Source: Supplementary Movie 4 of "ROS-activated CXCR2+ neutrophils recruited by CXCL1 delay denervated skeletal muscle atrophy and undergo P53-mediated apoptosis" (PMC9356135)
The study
The authors cut the sciatic nerve on one side in adult male mice, so that the gastrocnemius (calf) muscle loses its nerve supply without being directly injured. They ask whether neutrophils are present in this muscle and what they do there.

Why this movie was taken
It is one of a time series of live recordings after nerve cutting; this one is labelled Den(6-12h), meaning 6-12 h after denervation. The exposed gastrocnemius of a mouse under isoflurane is imaged by spinning-disk confocal intravital microscopy. Red is anti-PECAM-1, given intravenously to mark blood vessels; blue is anti-Ly6G (1A8), marking neutrophils. Single panel. Scale bar 10 µm. There is no running clock, and the frame interval is not given. The genotype is not stated for this movie, but is probably wild-type C57BL/6. The yellow arrow is not explained for the movie; in the matching figure, small yellow arrows mark muscle fibres and large ones blood vessels.

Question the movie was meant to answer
In this time window, are neutrophils present in the denervated muscle, where are they relative to the vessels, and how, if at all, do they move?

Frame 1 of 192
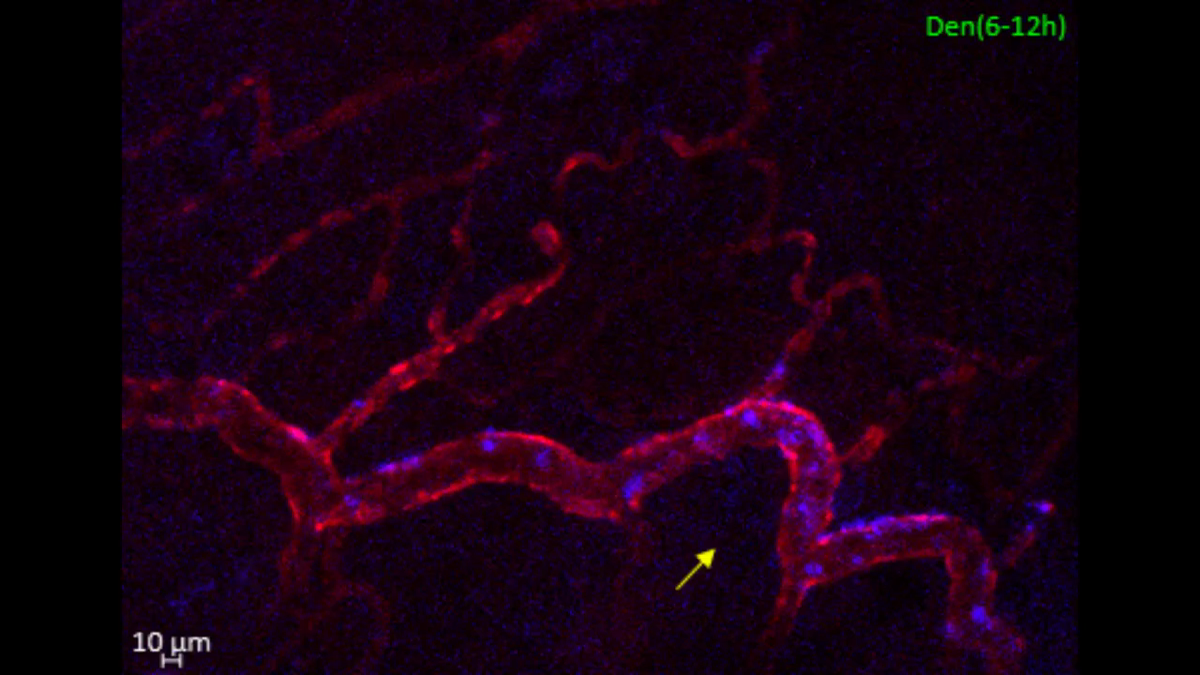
The gastrocnemius is a bed of contractile fibres served by capillaries that drain into venules. Its motor nerve has been cut but its fibres have not been directly injured, so a neutrophil response would have to start from inactive fibres, degenerating nerve endings or resident cells, or from the surgery and exposure themselves. In other tissues, activated venular endothelium displays selectins and ICAM-1, and neutrophils tether, roll, arrest, crawl and may then cross the wall. The movie asks how far along that sequence these cells have gone at 6-12 h.

PECAM-1 outlines the endothelium of a winding vessel about 25 µm wide, probably a venule given its calibre, thin branches and neutrophil load, though flow direction has yet to confirm this. Ly6G-positive neutrophils are already numerous: rounded cells lie within its outline, and others line its wall, most densely along the bend and the lower limb next to it. In the authors' 0-2 h recording of what appears to be the same vessel, distinct neutrophils are almost absent at the start, so they have accumulated since. A few occupy the narrow side branches. The unlabelled territory where the arrow points is presumably muscle fibre and holds almost no distinct neutrophils. The population looks mainly intravascular, but one projected frame cannot separate rolling from firm adhesion, or cells in the lumen from cells just over or under the wall.

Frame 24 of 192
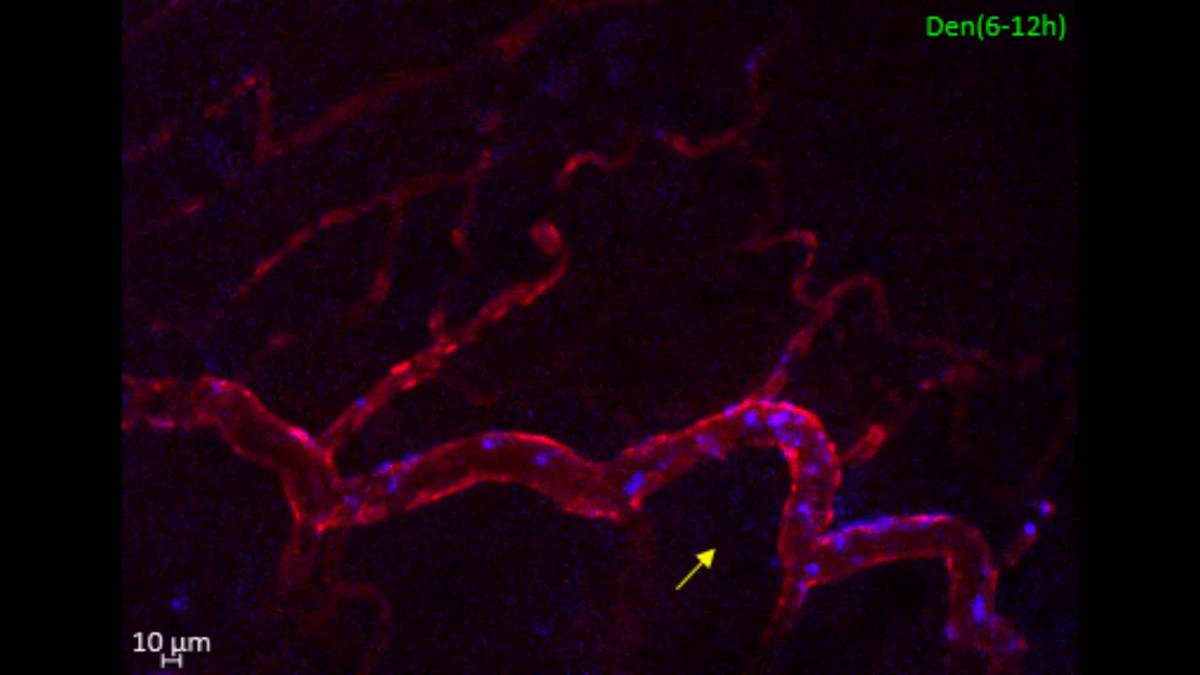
Neutrophils are both holding to this endothelium and newly stopping on it. Many Ly6G-positive cells along the straighter stretch, at the dip facing the muscle fibre and in the lower limb keep their positions relative to the PECAM-1 line, where flowing or rolling cells should have been carried away. In other inflamed venules such arrest depends largely on β2 integrins and endothelial ligands such as ICAM-1, probably here too, though the movie does not test it.

Late in the interval a bright neutrophil enters the bend from the side of the lower limb, pauses for a few frames, then moves about 20 µm to the apex, where a bright cell is held by the last frame. Others pass: cells shift about 12 µm between consecutive frames at the corner of the lower limb and just past the dip, then vanish, as rolling cells would. All these steps run the same way along the vessel.

In the thin branch joining the bend, an elongated neutrophil edges along the lumen away from the venule, too slowly for rolling and so probably crawling. No neutrophil can be followed through the PECAM-1 outline into the fibre territory; faint Ly6G signal beside the wall is too weak to establish exit.

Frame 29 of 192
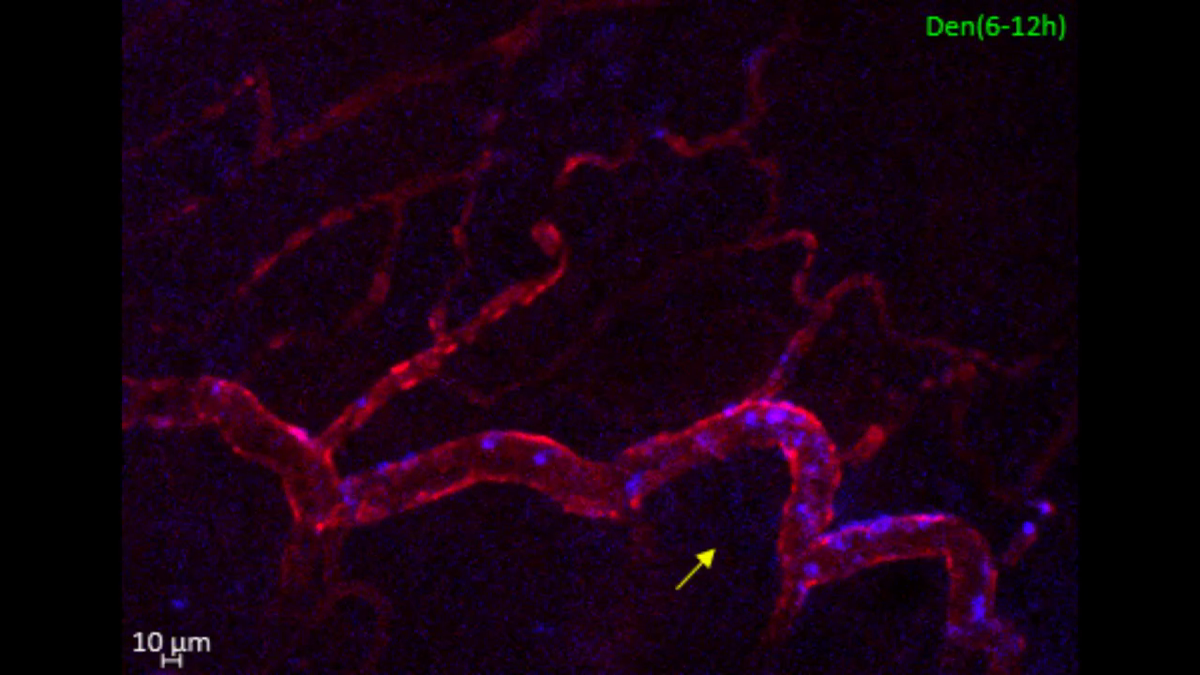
Neutrophils now appear to be moving along the vessel as well as holding to its wall, so rolling and firm adhesion probably coexist here. Two Ly6G-positive cells in the straight stretch, one beside its upper wall, stay put, as do the cells in the bend and lower limb. Other neutrophils appear near them for a single frame and are gone in the next. Taken in order, their positions suggest two successive cells travelling from the bend side toward the junction with the oblique side branch, one of them showing briefly at that junction. Steps of tens of micrometres, uneven in length, fit selectin-type rolling better than crawling, although different cells could be mistaken for one.

If these links are right, blood drains away from the bend and collects the side branch at that junction, which supports the venule reading. The resident cells shift little, and no neutrophil visibly crosses the PECAM-1-lined wall into the muscle fibre territory.

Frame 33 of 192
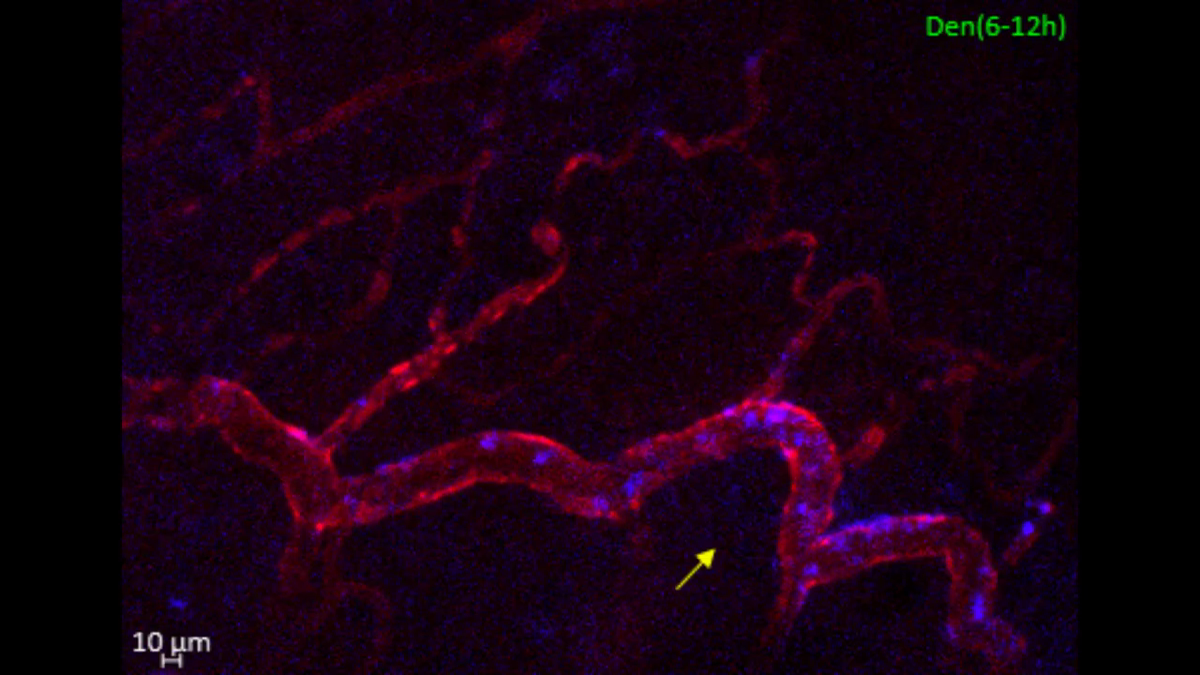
Neutrophils keep arriving along the endothelium while the adherent ones hold, which strengthens the picture of rolling and arrest side by side in this vessel. One Ly6G-positive cell appears on the wall of the straight stretch nearer the muscle below it, lies about 15 µm closer to the oblique branch junction in the next frame, and is then gone. Another shows for one frame in the vessel beyond that junction, and a further cell appears at the dip between bend and straight stretch. Each could be a different cell, but the stepwise shift again points away from the bend, as expected if the venule drains that way.

At the near side of the junction, Ly6G signal shrinks to one small, persistent patch, so a passing cell probably left a slower neighbour behind. The pair in the straight stretch, the bend cluster and the lower-limb cells barely move, consistent with firm adhesion. None visibly enters the fibre territory.

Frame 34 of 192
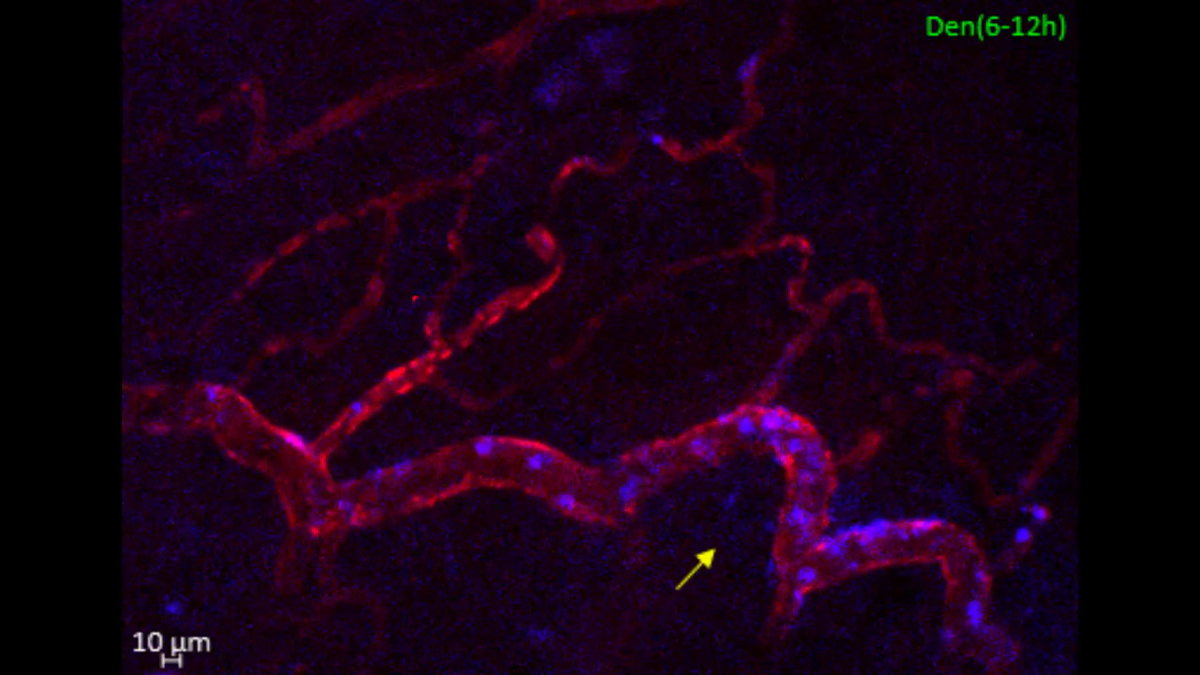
One neutrophil probably advances along the venule wall while most of its neighbours stay attached. The Ly6G-positive cell on the wall of the straight stretch nearer the muscle below it, just past the dip, now lies about 15-20 µm farther from the bend, allowing for a small shift of the whole tissue. That matches the previous step in size and direction, so it supports rolling toward the oblique branch junction, though a second cell replacing the first is possible. The pair beside it, the cell at the dip and the lower-limb cells hold their places relative to PECAM-1, as do two neutrophils in narrow side vessels, which may be adherent or simply held by the tight lumen.

More Ly6G signal appears inside the bend and faintly in the fibre territory near the arrow, but capillaries sharpen at the same time, so a focus change could account for it. It is not evidence of new recruitment or exit, and no neutrophil is seen crossing the wall.

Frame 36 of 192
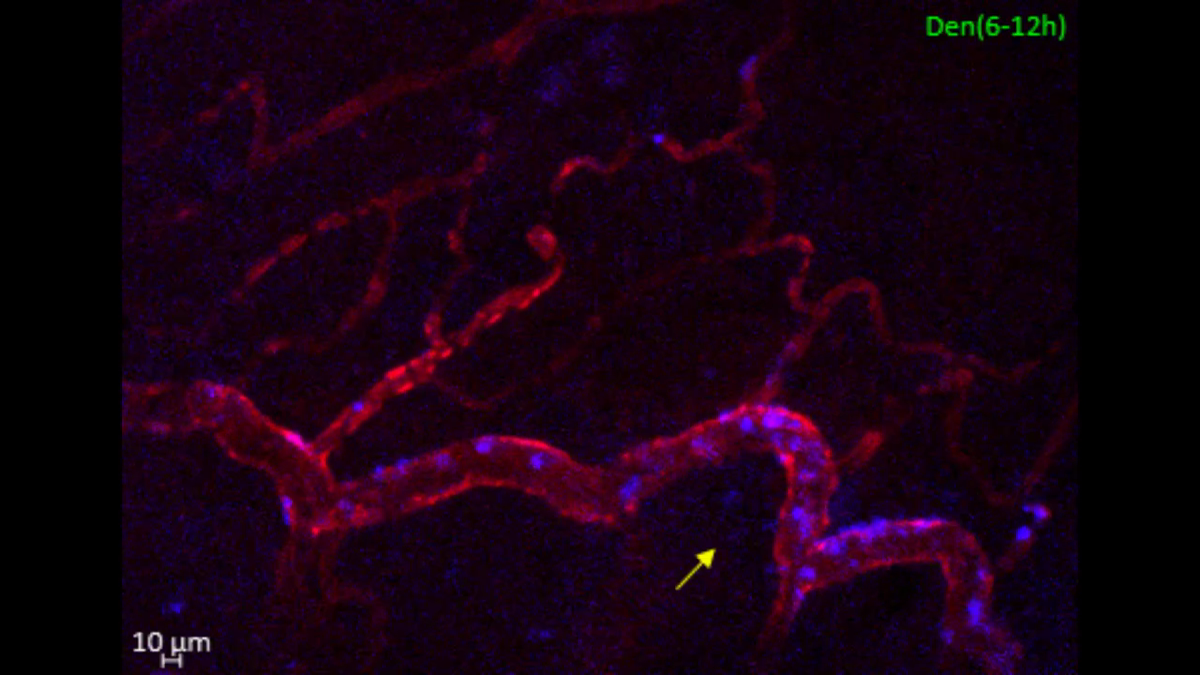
The neutrophil that was advancing along the venule wall has left its spot near the dip, again as expected for rolling past arrested neighbours. It probably moved about 15-20 µm farther from the bend, because the nearest adherent Ly6G-positive cell briefly looked elongated, as if two cells lay side by side, then became a single round cell again while holding its place. The adherent cell changing shape for a moment is the alternative. A patch that now shows in the straight stretch toward the oblique branch could be the same roller after a longer step, but that link is weak.

Another neutrophil appears at the wall just past the junction, on the side opposite the oblique branch, where none was distinct before. It could be a roller caught in passing or a new arrest; only its persistence would tell. The bend, dip and lower-limb cells stay attached, and none visibly crosses the PECAM-1-lined wall toward the fibre.

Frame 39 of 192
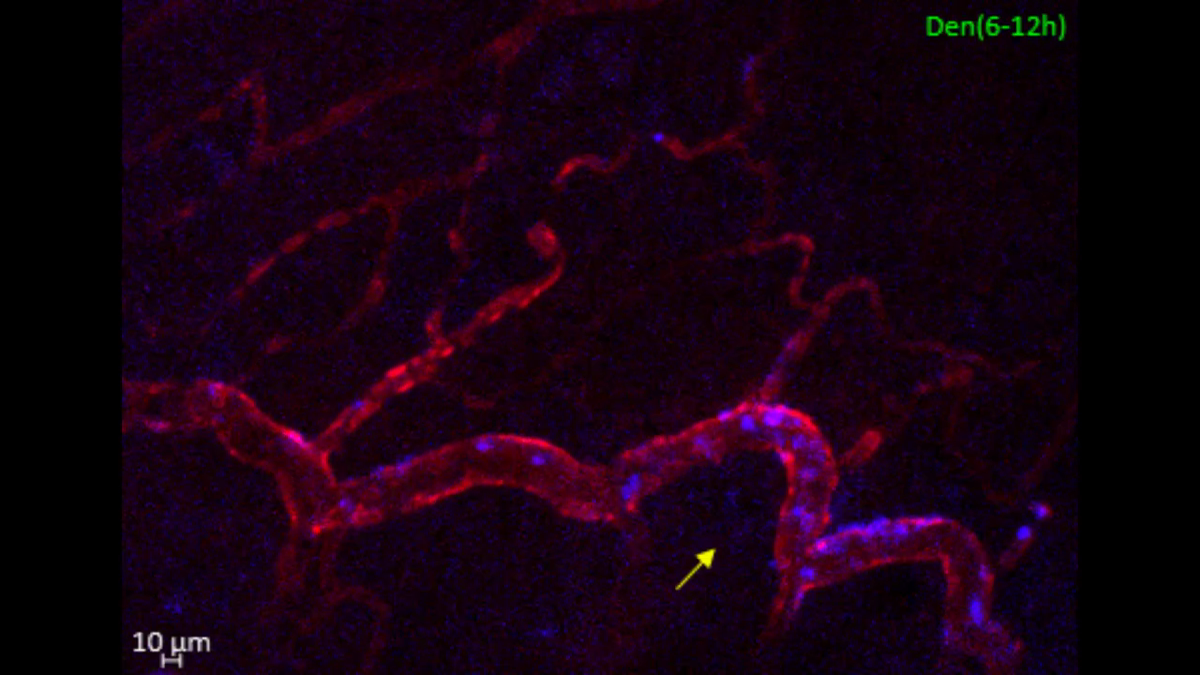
The neutrophil that had appeared on the wall just past the oblique branch junction did not arrest there. Its Ly6G signal is gone by the next frame and stays gone, so it was probably a roller caught in passing. Contact with this endothelium is therefore often brief, and only some cells appear to reach firm adhesion. The more central Ly6G patch in the straight stretch has also faded, consistent with a cell moving on, while weaker patches along the wall nearer the junction persist.

The adherent population changes little: the pair in the straight stretch, the cells at the dip and in the bend, and the lower-limb cells all hold their places, as do the two in the small vessel beside the lower limb. Neutrophils still line one wall of the lower limb densely, without evident spread into the muscle.

Faint Ly6G signal in the fibre territory near the arrow dims along with nearby capillaries, supporting a focus effect rather than cells that had left the vessel.

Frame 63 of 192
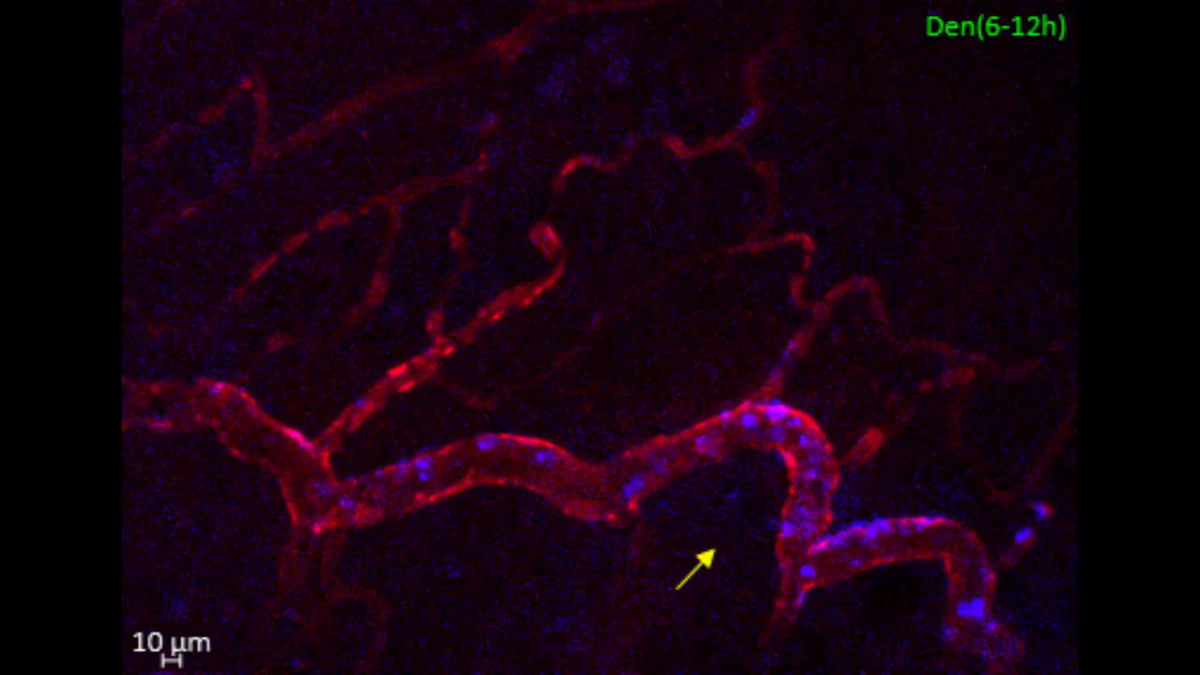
A roll-to-arrest sequence can now be followed in the venule. About two Ly6G-positive cells come past the dip, move toward the oblique branch in steps of roughly 10-35 µm, and stop against older, weaker wall-attached cells short of the junction. They form a bright two-lobed body within about a quarter of the interval. It then creeps about 5 µm farther downstream while reference cells stay fixed, so after arrest these cells probably crawled briefly. Other neutrophils run past them from the bend in steps of about 30-55 µm per frame, and one lingers in the segment rising to the bend for a few frames before leaving.

In one thin capillary well away from the venule, a neutrophil that had been held moves about 25 µm along the lumen and stops again. A smaller Ly6G spot ahead of it disappears only a few frames afterwards, so its release did not free the follower. This stop-and-go suggests lodging in a narrow lumen.

The cell low in the lower limb now looks doubled, perhaps because a second has stopped beside it. The older adherent cells barely shift, and no neutrophil can be followed through the PECAM-1-lined wall into the fibre.

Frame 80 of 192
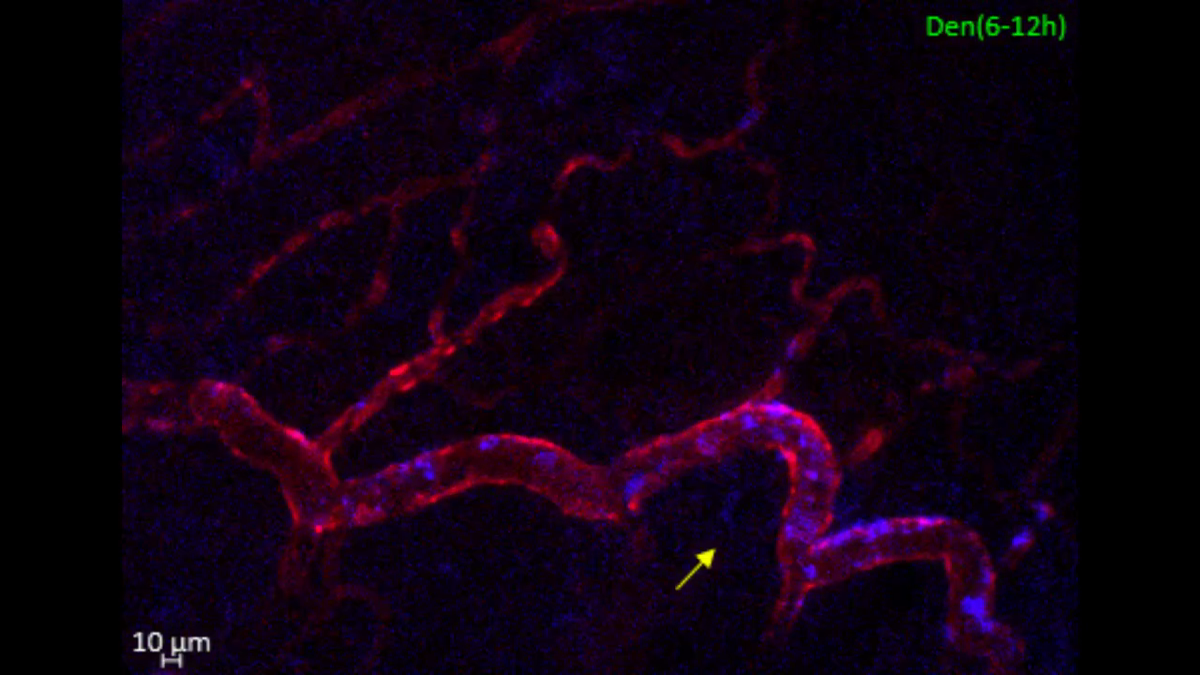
Firm adhesion dominates this interval. The newly arrested cells in the straight stretch have stopped creeping and hold their places, which strengthens the reading that they arrested rather than paused while rolling. The older cells at the dip, around the bend and along the lower limb also stay put. Early on, at least one neutrophil passes along the far wall of the vessel beyond the oblique branch junction, in steps of about 20-25 µm away from it, so rolling continues alongside.

In the small side vessel beside the lower limb, the two neutrophils no longer behave alike: one stays, while the other lengthens and its leading edge edges toward the venule. Its slow, continuous advance fits crawling in a tight lumen better than release into flow.

The doubled neutrophil low in the lower limb changes from two lobes side by side to a tilted, then more compact shape without leaving. This is probably two attached neighbours shifting against each other, or one cell changing shape.

Faint, streaky Ly6G signal inside the bend stays about as weak as before. PECAM-1 signal drops across the field in the last frame only, which is a recording change, not vessels closing. No neutrophil can be traced out through the wall.

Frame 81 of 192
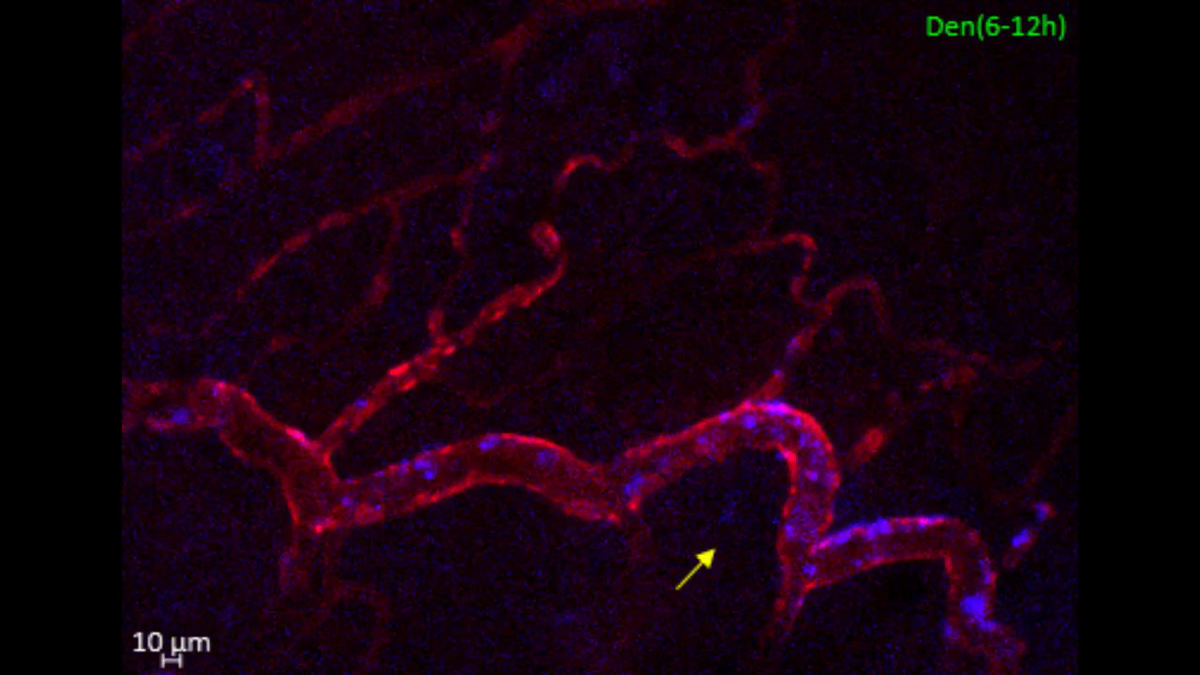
Neutrophils still pass through this venule while the attached population holds. A distinct Ly6G-positive cell now lies in the vessel well beyond the oblique branch junction, on the side away from the bend, where only weak signal was present before. It is probably a roller or a freely carried cell caught in passing. It cannot be matched to any cell in the previous frame, so it gives no speed, and only persistence would show arrest. Small Ly6G patches also shift between the dip and the bend and near the junction, but by too little and too ambiguously to track.

The newly settled cells in the straight stretch, the lower-limb cells and the two in the small side vessel keep their places across this single step, consistent with firm adhesion or lodging.

The streaky Ly6G signal in the fibre territory inside the bend does not change beyond its noise, while PECAM-1 signal recovers across the field. The streak therefore gives no sign of neutrophils arriving in or leaving the tissue, and none visibly crosses the PECAM-1-lined wall.

